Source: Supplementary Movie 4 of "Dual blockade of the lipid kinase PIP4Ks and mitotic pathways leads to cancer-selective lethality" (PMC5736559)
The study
The authors screened small molecules on matched human BJ foreskin fibroblasts, either only immortalised with hTert (called normal BJ) or fully transformed, including an inducible active H-Ras. They study one compound, a131, and how it affects the cell cycle, division and survival of the two cell types.

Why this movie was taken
It is one of a set of four time-lapse movies of mitotic progression: transformed or normal BJ cells, each with DMSO (the solvent control) or a131. This one is normal BJ cells with a131, as the label in the frames says. The movie list does not give the dose. The green signal is in nuclei and chromosomes; it is most likely GFP-histone H2B, which the paper says these cells stably express for its imaging, though the movie list does not name it. Single panel, live imaging at 37 °C. The printed clock runs from about 2 h to 17 h, 61 frames, so about 15 min apart; what its zero marks is not stated. Scale bar 10 µm.

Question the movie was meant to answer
In normal BJ cells given a131, do cells enter mitosis, and how do their chromosomes behave if they do?

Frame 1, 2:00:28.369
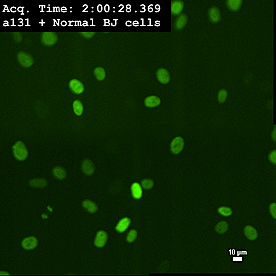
These are hTert-immortalised human fibroblasts with intact growth controls, and the labelled protein, probably GFP-histone H2B, sits in their chromatin, so it reports nuclear shape and chromosome condensation while the cell bodies and spindle go unseen. In a normal cycle, a fibroblast copies its DNA in S phase, then Cdk1-cyclin B drives chromosome condensation and nuclear envelope breakdown. The chromosomes align on a spindle, the checkpoint waits until kinetochores are attached, and the sisters separate into two nuclei, typically within about an hour. The experiment asks whether a131 lets these cells reach that stage, and whether they then align and segregate chromosomes. An arrest before mitosis would leave nuclei intact; a spindle defect would show as persistently condensed or scattered chromosomes.

At this moment nearly all the cells are in interphase: their nuclei are smooth ovals about 15-20 µm long, several with dark nucleolar gaps. The signal cannot separate G1, S and G2, and the brightness differences probably reflect reporter expression more than DNA content. One cell appears to be dividing: two small, compact chromatin masses lie roughly 10 µm apart, as sister sets do in anaphase or telophase. They are rather dim, so fragments of a dying cell remain possible; later frames should decide.

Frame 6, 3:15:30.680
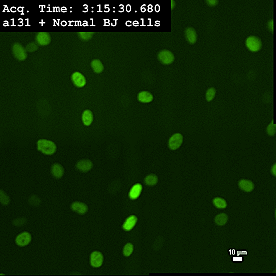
The dividing cell has completed chromosome segregation and left mitosis, which settles the earlier doubt in favour of late anaphase or telophase rather than death. Within 15 minutes its two compact chromatin masses became two rounded, smooth, fainter nuclei; they then enlarged and moved to nearly 30 µm apart. This fits Cdk1 inactivation: cyclin B is destroyed, phosphatases reverse mitotic phosphorylation, chromatin decondenses and envelopes re-form. The fading is probably the same histone label spread through a larger volume, and the separation suggests the daughters are respreading and crawling apart, though cytokinesis itself is unseen.

So a131 did not block mitotic exit in this cell, but it was already past metaphase when the movie began, so it says little about entry or alignment.

No other cell condensed its chromosomes. With roughly 30 nuclei and a fibroblast cycle of about a day, 75 minutes without a new mitosis cannot yet distinguish arrest from chance. The interphase cells remain motile, several nuclei having travelled tens of micrometres, and none fragmented.

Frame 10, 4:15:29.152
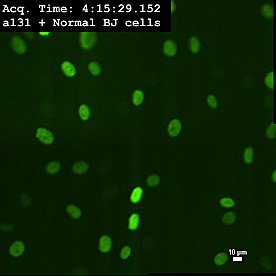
One cell has probably entered mitosis, the first candidate for entry since recording began. At 3:45 its nucleus, near the upper edge of the visible field, was still smooth; by 4:00 its chromatin was much brighter with a jagged outline, and at 4:15 it remains a compact, intense mass. This abrupt change fits Cdk1-cyclin B activation, with condensin packing the histone-labelled DNA into chromosomes as the envelope breaks down, so the cell is probably in prometaphase or metaphase. The label hides most of it, so alignment cannot be judged and the shrunken chromatin of a dying cell is not excluded. Separation into two sets would settle this. If it is mitosis, a131 does not block entry in every normal cell.

The other cells stay in interphase while they migrate and their nuclei turn. One nucleus has a notched, lobed edge, but it keeps its size and dark nucleolar gaps, so it is misshapen rather than condensing.

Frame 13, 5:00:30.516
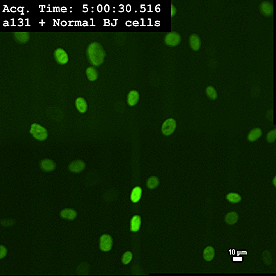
The suspected mitotic cell held its chromatin condensed until at least 4:30, when a bright sliver still showed beside the label, so condensation lasted about 30 minutes. By 4:45 it was no longer visible. It may have moved behind the label, divided there or died, so neither alignment nor segregation can be read from it. No pair of daughter nuclei has emerged.

All the other visible cells remain in interphase, with smooth or nucleolus-marked nuclei and no new condensation. The notched nucleus has kept its shape and texture for 45 minutes, which supports a stable deformity rather than slow prophase or apoptosis. Actomyosin-driven migration continues: one nucleus travelled more than 20 µm, so the compound has not shut down cell motility.

Three hours have now produced one completed mitotic exit and one probable entry. That is a low count for some 30 cells cycling daily, hinting at fewer entries, but the small sample and unknown cycle phases prevent calling it an arrest.

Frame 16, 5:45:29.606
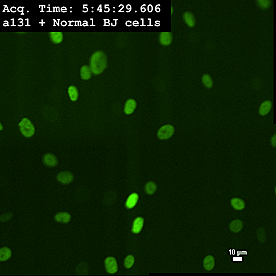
The cells remain in interphase, and no nucleus visible throughout these 45 minutes condenses its chromosomes, divides or fragments. Since condensed chromatin lasted about 30 minutes in the earlier candidate, a normal mitosis in full view should have appeared in at least one of the 15-minute samples. The fate of that candidate is still unknown: a sliver of chromatin showed below the label at 5:15, too little to identify, and no daughter pair has emerged.

The cells keep migrating, the fastest nucleus moving roughly 30 µm, so their cytoskeleton still works in a131. The notched nucleus turns as its cell moves but keeps its lobe and texture, again favouring a stable deformity. A small nucleus slides against an unusually large one, about 25 µm long, while their outlines stay distinct, so this looks like neighbours meeting. The large nucleus may be flattened, in G2 or polyploid; histone signal alone cannot tell.

The continued quiet adds to the suggestion of few mitotic entries, but it cannot identify an arrest point without the DMSO comparison.

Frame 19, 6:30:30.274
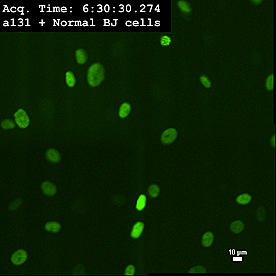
A normal cell in a131 has now entered mitosis in clear view, the best evidence so far that the compound does not bar every such cell. Its nucleus was still a smooth oval at 6:00; by 6:15 the chromatin had become a smaller, brighter ring of knobbly clumps around a darker centre, and at 6:30 it is a rough cluster about 11 µm across. Such rapid condensation fits Cdk1-cyclin B activation and condensin packing, probably with envelope breakdown. In other human cells, prometaphase chromosomes often form a ring around the growing spindle. Apoptotic fragmentation is less likely because the clumps stay together.

No plate is evident, but 15-30 minutes is too early to call this an alignment failure, and a metaphase plate seen from the pole could also look round. Lasting condensation without separation would point to a spindle problem or checkpoint delay.

The other visible cells remain in interphase. The small and large nuclei have moved apart, confirming that they were neighbours.

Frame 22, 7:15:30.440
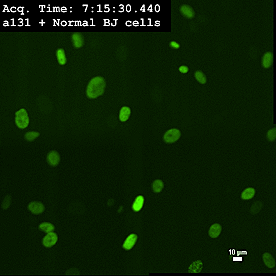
Normal BJ cells in a131 can complete mitosis: two cells have now gone from entry to sister separation in view. The cell caught in prometaphase stayed condensed at 6:45, had split into two compact sets by 7:00, and by 7:15 these lie nearly 30 µm apart, which argues against a lasting spindle failure there. A dim nucleus, smooth at 6:30, condensed by 6:45, formed a narrow metaphase plate at 7:00 and became two small masses about 13 µm apart at 7:15. Its plate implies working kinetochore attachments. Separation probably followed checkpoint release, when APC/C triggers securin destruction and separase cuts cohesin. Neither cell shows an obvious bridge or lagging chromosome, though small errors could escape 15-minute sampling.

At the lower edge, a third cell's smooth chromatin has become coarse and threadlike since 7:00, fitting prophase condensation. This cluster of entries weakens my earlier suggestion that they are rare, although without the DMSO comparison a partial reduction remains possible.

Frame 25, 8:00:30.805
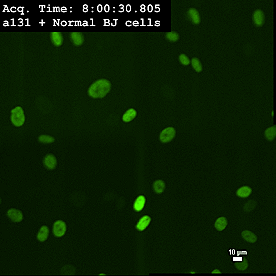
Both cells that separated their chromosomes in view have now returned to interphase, so normal BJ cells in a131 can finish mitosis and rebuild nuclei. The first cell's compact daughter masses, about 10 µm long at 7:15, become smoother, dimmer ovals and reach roughly 14 µm by 8:00. The second cell's smaller pair softens by 7:30 and is now barely detectable, as expected when a weakly labelled histone spreads through decondensing chromatin. Envelope re-formation and nuclear import probably drive this swelling. No micronucleus or bridge is apparent in the brighter pair; the faint pair is too dim to judge.

The lower-edge cell continued condensing: its threads became bright clumps by 7:30, supporting prophase moving toward prometaphase. It then slipped largely out of view, and the slivers there at 8:00 cannot show whether it divided.

No other nucleus clearly enters mitosis. The two brightest nuclei draw together because one cell migrates about 25 µm, not because either divides.

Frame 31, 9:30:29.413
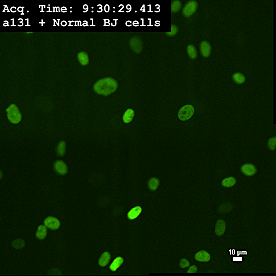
The cell that condensed at the lower edge has probably divided, adding a third separation in a131. Intense, blurred chromatin shows there from 8:15 to 8:45, where the condensing cell had slipped partly out of view. By 9:00 it has given way to a hazy rounded body with a second sliver about 10 µm away, and by 9:15-9:30 two small nuclei, about 10-12 µm long, lie side by side. They are most likely young daughters whose chromatin is decondensing. If this is one cell throughout, about 90 minutes passed between bright clumps and two bodies, twice as long as in the ring-shaped cell. The field edge hid its plate, and a mix of cells crossing the edge cannot be excluded.

No cell fully in view goes through mitosis in these 90 minutes, and most stay in interphase. Migration explains the other close pairs. One of the two brightest nuclei moves about 50 µm and ends beside a cell that entered from below. The large nucleus keeps its size without condensing. One migrating nucleus now shows sharper dark nucleolar gaps and a crisp rim; it could be approaching prophase, but it has not shrunk or broken into threads, so focus or flattening is equally plausible.

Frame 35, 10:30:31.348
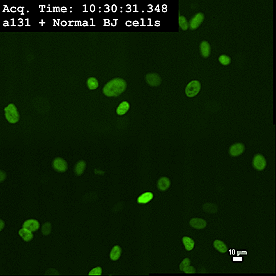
One weakly labelled cell has probably entered mitosis. Its nucleus was a faint, smooth, rounded interphase body through 10:15, but by 10:30 its chromatin is a brighter, uneven bar about 11 µm long, beside a dim interphase nucleus. Packing the same histone into less volume would make such faint chromatin stand out. The shape suggests a metaphase plate seen edge-on, though one frame cannot exclude prometaphase or a shrinking dying cell; separation would decide.

A second possible entry is weaker. At the edge of the field, a smooth nucleus at 9:30 gave way to a small, intense, jagged fragment at 9:45, then left view.

The nucleus with sharp nucleolar gaps travels about 27 µm without condensing for another hour, so prophase now looks unlikely. The two small lower-edge nuclei stay smooth and close together, as young daughters would. The brightest nucleus briefly becomes wedge-shaped, then rounds again, probably squeezed by its migrating cell's cytoskeleton.

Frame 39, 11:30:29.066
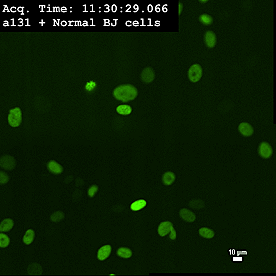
One normal cell has entered mitosis in a131 but has not yet separated its chromosomes. The small nucleus beside the large one was smooth at 10:30 and condensed into a bright, uneven mass by 10:45; from 11:00 to 11:30 its chromatin stays a jagged cluster about 10 µm across, with no clear plate. Prometaphase fits best, perhaps with unattached kinetochores keeping the spindle checkpoint on. The earlier ring-shaped cell had split within 45 minutes of first condensing, so this one is only now matching that time. Apoptosis remains possible, though the clumps hold together.

The weakly labelled bar has probably separated. It persisted at 10:45, and by 11:00 two faint masses of similar brightness flank its neighbour's nucleus, about 15 µm apart, as sister sets would. By 11:30 two very faint smooth bodies lie about 12 µm apart nearby, fitting daughters that decondense. From bar to two masses took about 30 minutes.

Other cells remain in interphase and motile, one nucleus passing its neighbour over nearly 50 µm. The new lobe against a lower nucleus is probably a neighbour that crawled up from below.

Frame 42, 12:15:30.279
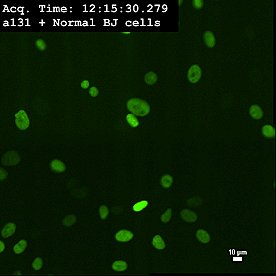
The delayed cell has probably divided, so its prometaphase was slow rather than a permanent arrest. Its chromatin, still one jagged cluster at 11:30, blurs at 11:45, appears as two adjoining masses by 12:00, and forms two smooth, round bodies about 10 µm wide and 13 µm apart at 12:15. Their similar size and texture suggest young daughter nuclei, decondensing after checkpoint release and cyclin B loss, and make apoptosis less likely. From first condensation to two masses took about 75 minutes, against about 45 for the ring-shaped cell. Late kinetochore attachment could explain the delay, but one cell cannot attribute it to a131. The chromatin left focus during separation, probably because the rounded cell shifted in height, so alignment and any lagging chromosome went unseen.

No other visible nucleus shows clear mitotic condensation. The lobe on the lower nucleus has pulled away as a separate, tapered nucleus, confirming a neighbour. The presumed faint daughters remain too dim to judge.

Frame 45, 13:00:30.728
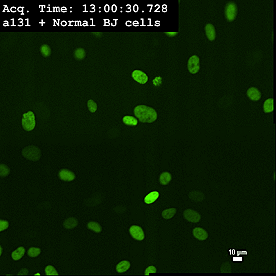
Another normal cell has entered mitosis in a131, so entry still occurs about 11 hours into the recording. Its nucleus, a smooth round body above the large nucleus at 12:15, shrank and became notched by 12:30. It then condensed into a small clumpy ring by 12:45 and is a jagged rosette about 10 µm across at 13:00. This resembles the earlier ring-shaped cell that went on to divide and fits prometaphase, with chromosomes probably arranged around the forming spindle. No plate is evident, but about 30 minutes is too soon to call a delay. Apoptotic fragmentation is possible but less likely while the clumps stay together.

The slow cell's two products are now convincingly daughters: they enlarge into smooth interphase nuclei and crawl from about 13 to nearly 60 µm apart, so its delay ended in mitotic exit and renewed migration. The bright nucleus beside the new mitosis migrated in from behind the label and is not its sister.

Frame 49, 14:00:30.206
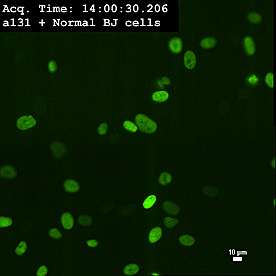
The rosette-shaped cell has probably divided, with no sign of a lasting prometaphase arrest. Its chromosomes form a narrow, rough plate at 13:15, implying that kinetochores have captured spindle microtubules. By 13:30 the chromatin is a small, smooth mass with a fainter haze nearby, and by 14:00 it forms two adjoining bodies, the clearer one rounded and about 10 µm across. The likeliest reading is one daughter reforming its nucleus while its sister lies out of focus; unequal segregation or death is less likely but not excluded, because separation was not resolved. The timing, under an hour from condensation, resembles the first ring-shaped cell.

Two more normal cells enter mitosis in a131. Near the right edge, a smooth nucleus becomes notched by 13:30 and a jagged cluster about 11 µm wide by 14:00, fitting prometaphase. At the lower edge, another condenses into bright clumps by 13:30, then slips largely out of view. One small nucleus has narrowed and brightened but stays smooth, so squeezing or early condensation are both possible.

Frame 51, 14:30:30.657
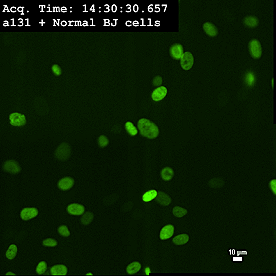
The newest daughter pair now supports a completed division. At 14:15 the rosette cell's chromatin forms two separate, rounded, smooth bodies about 12 µm apart, making death or grossly unequal segregation less likely. Only one remains distinct at 14:30; its sister has probably slipped out of focus or against the bright neighbouring nucleus.

A very weakly labelled cell near the large nucleus has probably entered mitosis too: its faint, round nucleus becomes a small uneven clump at 14:15 and stays compact at 14:30.

The right-edge cell is still mitotic. Its jagged chromosomes blur into a haze at 14:15 and return as a bright, elongated, defocused bar at 14:30, perhaps a plate seen edge-on after the rounded cell shifted in height; no separation is visible. The lower-edge cell still shows intense chromatin an hour after it condensed, but the field edge cuts it, so a delay cannot be called.

A notched nucleus at the left may be starting prophase: it has shrunk slightly and its chromatin is coarser and knobbly, though folding could look similar. The narrowed small nucleus lengthens and dims as it migrates, which favours squeezing over condensation.

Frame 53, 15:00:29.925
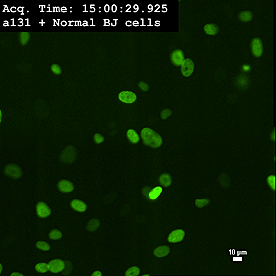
The right-edge cell has probably separated its chromosomes, so its mitosis moved on rather than arresting. Its chromatin is a bright streak in out-of-focus haze at 14:45, perhaps a plate or early separation. By 15:00 it is a compact bright mass plus a blurred one about 15 µm away, most likely sister sets at different heights in a rounded anaphase or telophase cell. Condensed chromatin was present for about 75 minutes, and the blur could hide lagging chromosomes or unequal segregation.

The very weakly labelled cell has probably divided as well: its clump is replaced at 14:45 and 15:00 by two faint bodies about 10 µm apart, some 30 minutes after it condensed.

The rosette cell's division is now convincing: its missing sister reappears at 14:45 from beside the bright neighbour. By 15:00 the two similar, smooth daughter nuclei are nearly 40 µm apart, consistent with renewed migration.

The notched left nucleus is still knobbly at 14:45, then crosses the field edge, leaving possible prophase unresolved; the lower-edge cell also leaves view without a readable outcome. The small narrowed nucleus broadens again and stays smooth, supporting squeezing.

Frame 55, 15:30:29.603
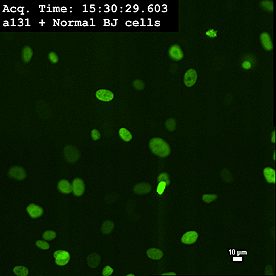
Another normal cell has entered mitosis in a131, so entry continues more than 13 hours into the recording. Near the upper edge, a smooth interphase nucleus at 15:00 becomes a bright, clumpy cluster by 15:15. By 15:30 it is a jagged mass about 12 µm across with short projections, probably chromosome arms in prometaphase. No plate is evident, but 15-30 minutes is too soon to call a delay.

The right-edge cell has probably begun rebuilding nuclei. Its compact mass becomes smooth and round, widening from about 8 to 10 µm as Cdk1 activity presumably falls. Only haze marks the presumed sister, perhaps at another height, so equal segregation is unproven.

The brightest nucleus narrows and intensifies while remaining smooth-edged. Squeezing by its migrating cell or early condensation could explain this, since saturation hides its chromatin texture. Two lower-left nuclei now overlap because their cells crawled together, and another pair meets the same way; neither is dividing.

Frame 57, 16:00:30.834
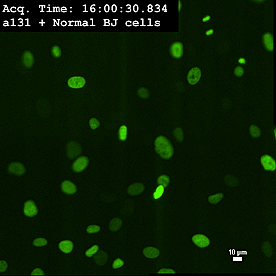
The upper-edge cell aligns and separates its chromosomes, adding a well-resolved division in a131. Its jagged prometaphase mass becomes a narrow bar about 11 µm long at 15:45, fitting a metaphase plate seen edge-on. By 16:00 two compact sets with nearly equal label lie about 15 µm apart, separated roughly across the former plate, as a bipolar spindle would pull them. From first visible condensation to separation took about 45 minutes, like the first ring-shaped cell. No bridge or lagging chromosome is visible, though anaphase itself fell between samples.

The right-edge cell's sister has probably come back into focus: two bodies now lie about 12 µm apart. One is round and dim, the other smaller and much brighter. Their total histone signal is nearly the same, which argues against grossly unequal segregation. The small one is probably as much chromatin packed tighter, through slower decondensation, an edge-on orientation or a shrinking, dying daughter.

The brightest nucleus stays smooth-edged and elongated, favouring squeezing over mitosis. Another nucleus narrows and brightens without forming chromosome clumps. The overlapping lower-left nuclei separate as their cells migrate, confirming that they were neighbours.

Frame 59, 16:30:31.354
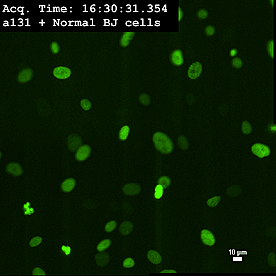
Two more normal cells enter mitosis in a131, so entry continues near the end of the recording. The large lower-left nucleus is still smooth at 16:15, but by 16:30 its chromatin is a branched cluster about 15 µm long, probably prometaphase chromosomes with protruding arms. The second cell, below and to its right, shows coarser chromatin and a sharper, irregular outline at 16:15, fitting prophase; by 16:30 it is a compact, notched mass about 11 µm across. Neither shows a clear plate, and it is too soon to judge delay. A third nucleus, cut by the right edge, becomes intense and jagged from 16:15, a possible entry.

The upper-edge daughters round up, dim and widen to about 11 µm while keeping their total label, so that division has ended in nuclear re-formation. In the mismatched pair, the small body dims only slightly and stays compact, about 6 µm across. The two bodies still carry nearly equal label, so it has probably failed to decondense on its sister's schedule rather than received fewer chromosomes; early death or an edge-on nucleus could look the same.

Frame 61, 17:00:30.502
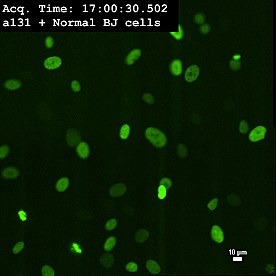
Normal BJ cells are still entering and progressing through mitosis in a131 as the recording ends. The lower-left cell's branched chromosomes draw into a jagged mass about 12 µm long by 17:00, while its neighbour's form a rough bar with small projections and surrounding haze. Both fit chromosomes gathering toward a metaphase plate, probably with some still unaligned. Neither separates before the movie stops, so their outcomes are unknown. In the lower-right corner, a dim, smooth nucleus becomes coarse at 16:45 and a clumpy network by 17:00, fitting prophase. The possible right-edge entry left view.

In the mismatched pair, the small body stays dense and flattened, about 7-9 by 5 µm, and has not enlarged an hour after it came into focus beside its decondensed sister. Its near-equal label seen earlier argues against gross missegregation, leaving failed decondensation, a dying daughter or an edge-on nucleus. The brightest nucleus stays smooth, again favouring squeezing.

Overall, these cells can enter mitosis, align and usually segregate chromosomes in a131, with no lasting arrest in any cell followed to completion. Subtler delays or errors would need the DMSO comparison.

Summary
These hTert-immortalised fibroblasts keep cycling and crawling in a131. The chromatin label, probably GFP-H2B, shows that most nuclei are in interphase at any moment. Cells entering mitosis pack chromatin into bright clumps within about 15 minutes, as expected when Cdk1-cyclin B becomes active. Condensin, the spindle and the checkpoint are inferred from other work; in HeLa cells, chromosomes covering the young spindle form such a rosette before they align (PMC5832872). One cell was already separating its chromosomes at 2:00. After one probable entry at 4:00, clear entries came from 6:15. The ring-shaped cell and a dim cell separated sister sets by 7:00 and 7:15. A cell at the lower edge, in prophase at 7:15, probably separated by 9:00, and a weakly labelled one by 11:00. A slow cell condensed by 10:45 and probably divided by 12:00. The rosette cell condensed by 12:45, formed a plate at 13:15 and yielded two nuclei that were distinct by 14:15. A very faint cell and the right-edge cell probably separated by 14:45 and 15:00. The upper-edge cell aligned at 15:45 and separated by 16:00. Nearly all followed daughters decondensed, and several migrated apart. Two cells remained condensed and a third was probably in prophase at 17:00.

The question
Yes: normal BJ cells enter mitosis in a131, and most followed to an outcome condense, align and separate their chromosomes into two nuclei. The 6:15-7:15 and 15:15-16:00 sequences are clearest; plates appear at 7:00, 13:15 and 15:45. Sister bodies in the clearest pairs carry label equal to within about 5%, which argues against gross missegregation. From visible condensation to separation took about 30-75 minutes in cells in view, and roughly 105 in the edge cell; none followed to completion stayed arrested. In the DMSO movie of normal cells, five mitoses took about 15-45 minutes, and five cells entered in its 7 hours, against three clear and one probable here over the same clock times, with similar numbers of nuclei. So a131 causes no large loss of entry. A modest slowing is possible, but the ranges overlap and the samples are small. Sampling every 15 minutes could miss lagging chromosomes. The latest mitoses have no outcome.

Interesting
First, mitosis may be slightly prolonged: typically about 45 minutes in a131 against 30 in DMSO. Slower kinetochore attachment could explain it, or chance, since the difference rests on one small field each and is not statistically firm. Confidence is low. Faster imaging of many matched cells, with a checkpoint marker such as Mad2, would test it.

Second, the right-edge division left a mismatched pair: one body stays dense and about 7-9 by 5 µm beside a larger, dim nucleus, yet their total label is nearly equal. That points to similar chromatin content packed differently, through failed decondensation, a dying daughter or an edge-on nucleus, rather than unequal segregation. The mismatch is clear, its cause uncertain. Z-stacks, a nuclear-import marker and an apoptosis marker would distinguish these.

Third, an unusually large nucleus, about 25 µm long, was followed from 5:45 to 17:00 without visible mitosis while neighbours divided. It could be polyploid, senescent, in prolonged G2 or simply flattened. Its size and persistence are well supported, its state unknown. DNA content, 3D volume, cyclin B and p21 staining and longer tracking would help.

